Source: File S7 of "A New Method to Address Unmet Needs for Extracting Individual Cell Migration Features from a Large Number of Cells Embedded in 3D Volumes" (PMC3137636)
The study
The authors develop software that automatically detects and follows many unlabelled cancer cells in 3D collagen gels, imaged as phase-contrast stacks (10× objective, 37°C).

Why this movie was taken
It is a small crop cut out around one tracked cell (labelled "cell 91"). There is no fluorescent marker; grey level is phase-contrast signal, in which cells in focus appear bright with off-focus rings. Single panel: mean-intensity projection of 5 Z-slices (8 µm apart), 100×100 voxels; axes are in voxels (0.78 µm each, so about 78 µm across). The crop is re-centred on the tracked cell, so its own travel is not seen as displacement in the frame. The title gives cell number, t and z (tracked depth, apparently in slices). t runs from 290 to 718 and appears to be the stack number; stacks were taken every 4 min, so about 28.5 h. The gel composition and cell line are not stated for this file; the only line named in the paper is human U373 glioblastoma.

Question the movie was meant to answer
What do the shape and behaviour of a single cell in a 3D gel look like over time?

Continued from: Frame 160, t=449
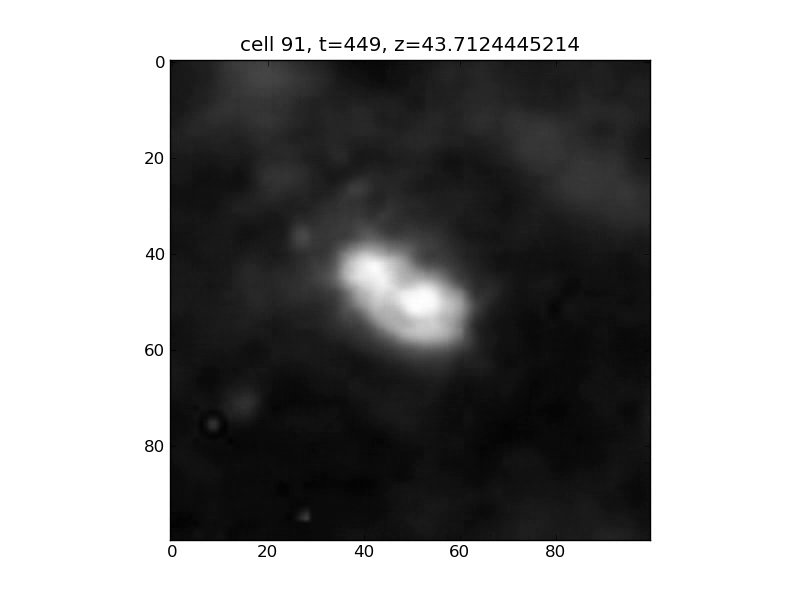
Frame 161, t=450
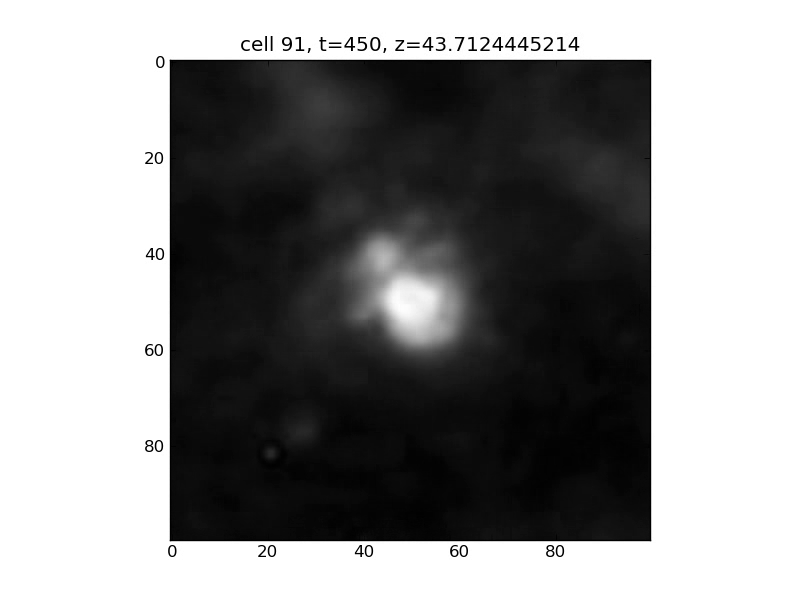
The cell completes its turn by moving its body into the lobe it had just pushed out. Nearby specks slip rearward together, giving roughly 10–12 µm of travel in 4 min, among its fastest steps. Mapped against those specks, the single bright core now lies within about 4 µm of where the lobe was, while the old core's place is empty. This supports a gripped process filling with cytoplasm before actomyosin contraction brings up the rear, although neither adhesion nor the nucleus is visible. The twin lobes have become one compact core, so division is now unlikely.

The leading side carries a rounded knob, a short point on one flank and fainter, ragged processes. The knob lies about 4 µm from where the next gel-fixed fleck should be, so it may be a protrusion or bleb reaching that material, or partly the fleck itself. One faint fleck farther ahead matches its expected place and is probably gel material. Tracked depth is unchanged, making refocusing a weaker explanation.

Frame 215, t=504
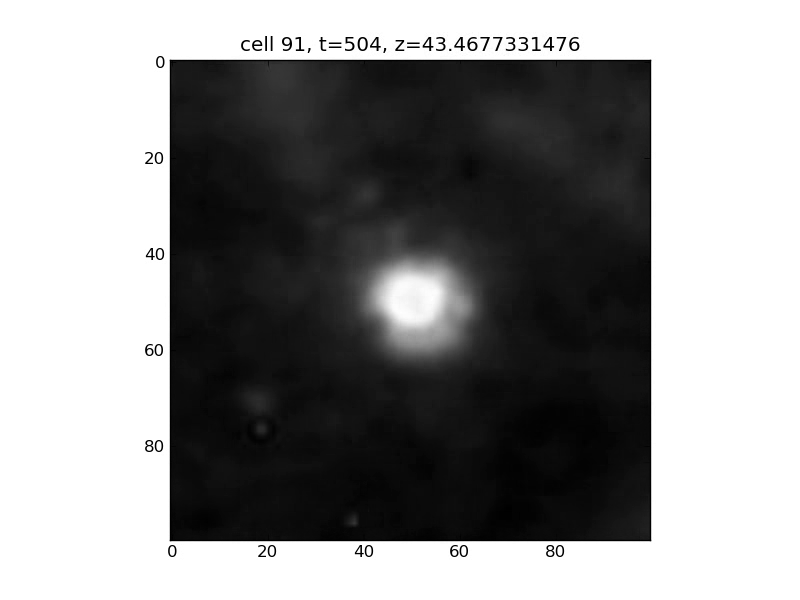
The cell carries its turn a little further but cannot keep it: it backs off, returns and backs off again before settling into a compact, weakly polarised state. Relative to the faint flecks and a blurred spot nearby, it gains about 9 µm more by t=454 as the knob and ragged processes merge into the body, which by t=459 tapers toward its former rear. It then retreats about 12 µm by t=461 and slides about 10 µm sideways by t=469.

At t=472 it stretches back toward the flecks behind a bright lobe, much as it did at t=449, and covers about 15 µm in 12 min. By t=478 it has moved some 11 µm away again, at nearly constant tracked depth. Repeated grip on the same patch of collagen, followed by lost anchorage and actomyosin recoil, would explain this, though neither is visible. One last jump of about 10 µm at t=488–490 partly relaxes, and the cell is nearly still after t=495.

Outside these bursts the body stays about 16 µm across from t=477, with a dimmer lobe at the old rear, short flank points at t=486 and a small knob at t=504. Tracked depth varies within about two slices over the interval, so it may colour some single stacks. Nearly two hours of mostly round shape without daughters gives no evidence of division.

Two sharp specks keep a fixed spacing while the blurred spot and flecks shift about 5 µm against them, so the sharp ones probably lie in the optics, and earlier travel estimates may include gel or stage drift.

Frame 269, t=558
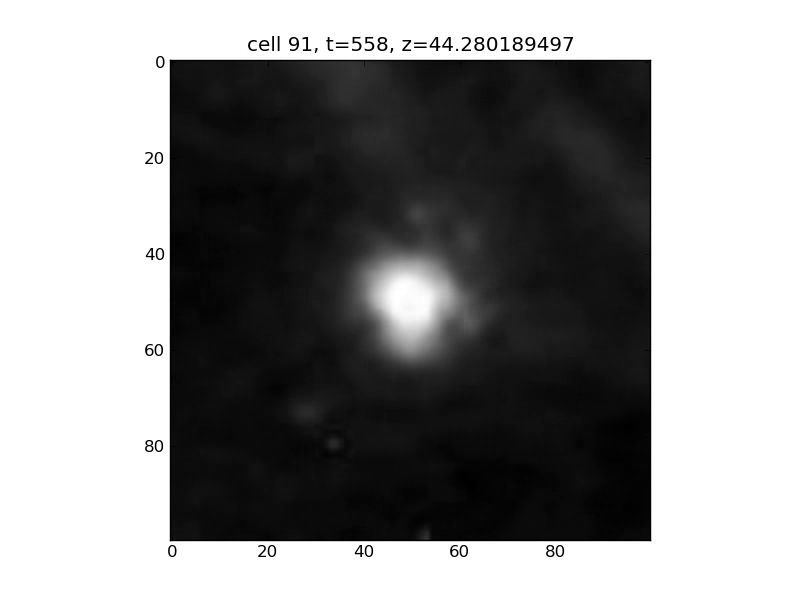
The cell stays largely arrested for roughly another two hours, then makes one short excursion and backs out of it, so motility was suspended rather than lost. Until t=531 its compact core and dim rear lobe change little; it puts out brief flank points at t=510 and shifts about 6 µm at t=511–517 before drifting back. By t=540 the body stretches obliquely and has moved about 8 µm past the gel flecks, at the same tracked depth as at t=531, with a dim envelope on its leading side. It goes about 7 µm further by t=549, then retreats about 9 µm on a different line by t=558. Brief front–rear polarity, weak grip and actomyosin recoil would explain this, as before.

By t=549 the cell is round again, though a depth shift of over one slice may exaggerate this and hide the flecks. At t=558 a blunt lobe points roughly along the retreat, perhaps a new front, and a faint process appears on one flank. The flecks still keep pace with the blurred spot, supporting gel-fixed material. No daughters appear.

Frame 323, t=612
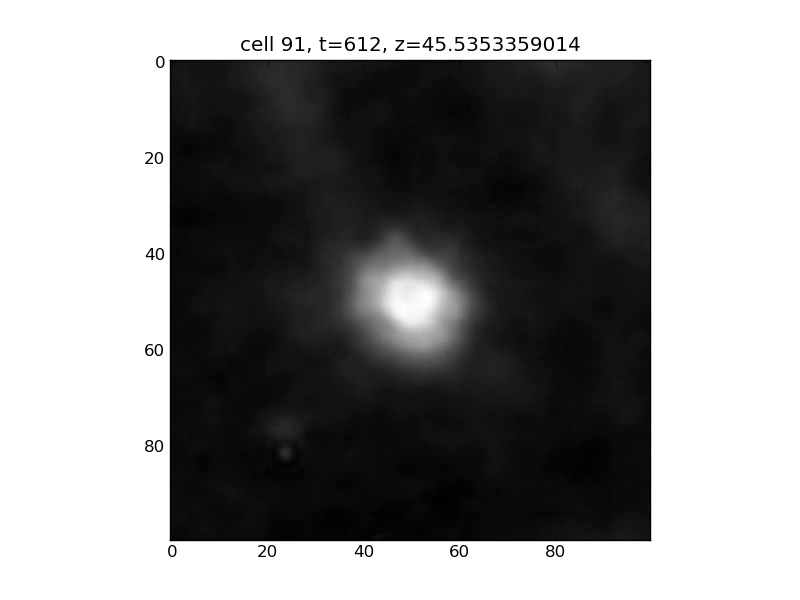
The cell now makes its clearest bid for polarity, sending out one long, straight process, but it cannot hold that front. Small points on one flank at t=585–590 are followed by a thin process that is already about 17 µm long at t=591 and about 25 µm at t=594, with a brighter tip, and reaches the edge of the crop by about t=597. It therefore grows at roughly 0.7–0.9 µm per minute, and its tip moves forward past nearby specks, so this is a growing protrusion rather than a retraction fibre. It probably follows a collagen fibre, though none is visible.

Once the process thickens, the body tapers into it and surges about 18 µm the same way between t=598 and t=604. A thin strand trails from the opposite end at t=600–602, reaching back toward gel-fixed flecks, and is gone by t=603; it is probably a retraction fibre from a rear that still held on. This supports a gripped front with actomyosin pulling the body up.

At t=604 a bright swelling appears partway along the process, and one stack later only a short, bright stub is left. By t=612 the round body has backed up about 24 µm, to within 1–5 µm of its t=576 position. Tracked depth is constant while the process grows and the body surges (t=591–604), but it drops by over one slice at t=605, so refocusing may hide part of the process; it cannot explain the retreat. Lost anchorage followed by recoil fits. The small point on the old rear nearly coincides with a gel-fixed fleck, so it may not be a protrusion.

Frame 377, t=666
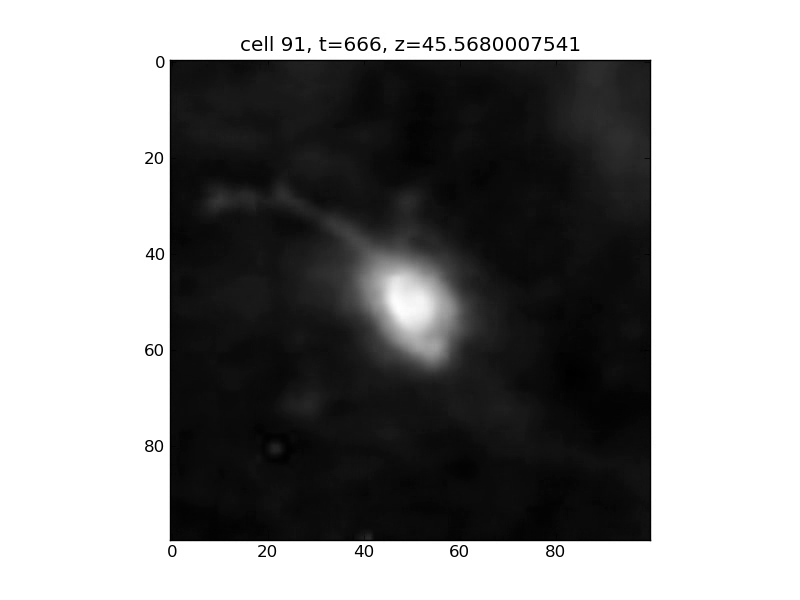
The cell stays mostly arrested for these 3.6 hours, then polarises again with a second long process, this time from the opposite half of the body to the last one. Until t=648 it is a compact core with a dim lobe. Its one sizeable move is an excursion of about 9 µm that begins near t=620, leads with a small flank point at t=630 and is undone by about t=634, with the point gone by t=639. Short streaks flicker on the side of the future process at t=652–655 but do not last. At t=657–658 the lobe tapers away from that side just as a thin thread appears there; it is about 14 µm long at t=660, carries a bright tip at t=663, and by t=666 is about 30 µm long, while the body stretches along the same axis.

The process grew at roughly half a micrometre per minute at constant tracked depth. The body barely moved along that axis relative to the gel flecks, so this is probably actin-driven growth, not a retraction fibre. Its kink and beaded end suggest it is following collagen fibres, perhaps changing fibre at a junction, though none is resolved. The body has not yet been pulled after it, so grip is unproven.

At t=621 faint flecks sit apart from the flank where the t=612 point was, supporting the gel-fixed reading.

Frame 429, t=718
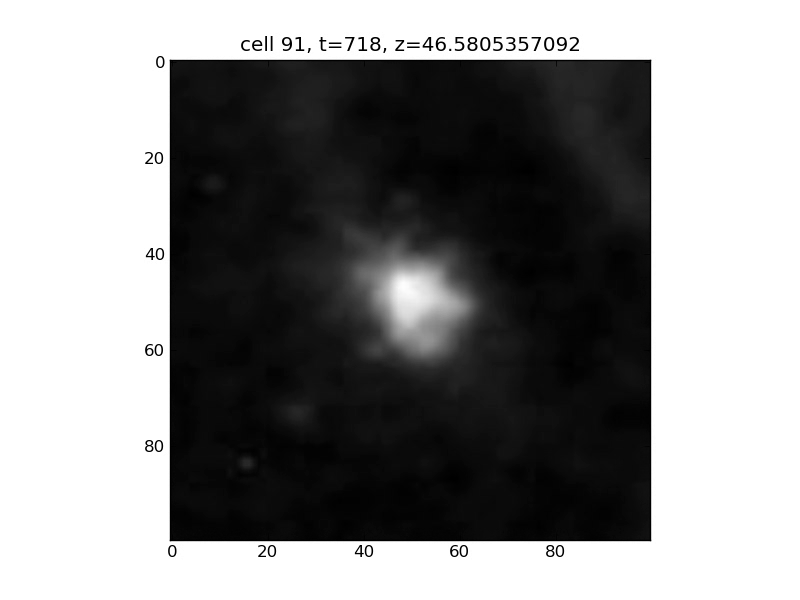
The cell dismantles its second long process and ends the movie as it spent most of it, compact, restless and without a dominant front. At t=675 the process is thicker and reaches only about as far as its former kink, measured against the gel flecks, while the body has moved roughly 5 µm toward it. A shorter process briefly appears on the opposite side. By t=683 the body has slipped back a similar distance and only a stub remains, and by t=692 that is gone. Weak grip, then lost anchorage and actomyosin contraction would explain this, although a one-slice depth shift may hide the last of the process. A spot persists within a few micrometres of the former tip, perhaps a remnant or a gel particle it had reached.

From t=692 the body barely travels. At constant tracked depth, it sprouts a blunt protrusion on the old front by t=709 and uneven points around its rim by t=718, probably competing actin protrusions or blebs. No division is seen by the end.

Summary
This single cancer cell repeatedly builds a front, moves briefly and loses it. The likely cycle is actin-driven protrusion, weak grip on collagen, actomyosin pulling, then lost anchorage and recoil; none of these molecules is visible. The cell begins compact (t=290), makes directed runs with a sharp turn (t=345–367), and then alternates between a spread skirt and a compact core, the clearest collapse coming at t=372–373. Out-and-back excursions of roughly 10–20 µm follow (t=421–434, t=448–461, t=470–478, t=531–558), separated by near-arrest, notably from about t=495 to t=531. Later it extends two long, thin processes from opposite halves, at t=591–604 and t=658–675. The body follows the first by about 18 µm and the second by about 5 µm, then slips back as each is lost. At t=718 it is compact with several competing points. No division is seen. Sharp specks that never change spacing probably lie in the optics; a blurred gel spot drifts slowly against them, so slow travel may include stage or gel drift, but the fast excursions do not.

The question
The movie answers this partly. One cell's shape is mostly compact (t=290), interrupted by broad lobes (t=361), rough many-pointed rims (t=450, t=718) and rare long processes (t=594–603, t=666). Its behaviour is intermittent: short runs, sharp turns, reversals and long pauses, without lasting polarity. Shape changes at constant tracked depth are the most reliable (t=372–373, t=448–450, t=591–604, t=658–666). The movie does not show mechanism or fibres. The re-centred crop makes travel an inference from gel flecks and specks. Averaging through depth also blurs true 3D shape; at t=361 and t=400, depth shifts complicate the reading. The dim lobe stays on one side of the image through every change of course, so it is probably partly optical. One cell cannot show what is typical.

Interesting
1. From t=400 the cell appears confined. Measured against the blurred gel spot, it spends half its time within about 5 µm of one central place and 95% within about 12 µm, and its typical displacement levels off at 8–9 µm whether one waits one hour or nine. It may be held by pores or tethers. Confidence is moderate for lateral confinement, low for its cause, since tracked depth rises by about three slices. Embedded beads and altered pore size would test it.

2. The body backs up about 24 µm as the long process is lost (t=604–612), nearly regaining its earlier place. Elastic collagen or a rear tether could pull it back; a thin trailing strand is seen at t=600–602, but it is gone before the retreat starts. In other cells, soft collagen networks favour slipping adhesions (PMC4643399), and stretched fibres recoil and carry the cell when adhesions fail (PMC6414652). Confidence is high for the retreat, low for the cause. Fibre imaging, with laser cutting of front or rear, would separate these.

3. Four excursions end in nearly the same place, within about 10 µm of one another (t=428, t=454, t=473, t=548), and at t=448–450 a process reaches flecks left there, then fills. The flecks may be retained membrane or remodelled collagen offering easier grip, or the cell may simply have one open path. Confidence is low to moderate. Membrane and collagen labels, with return frequencies compared against random turning across many cells, would test it.

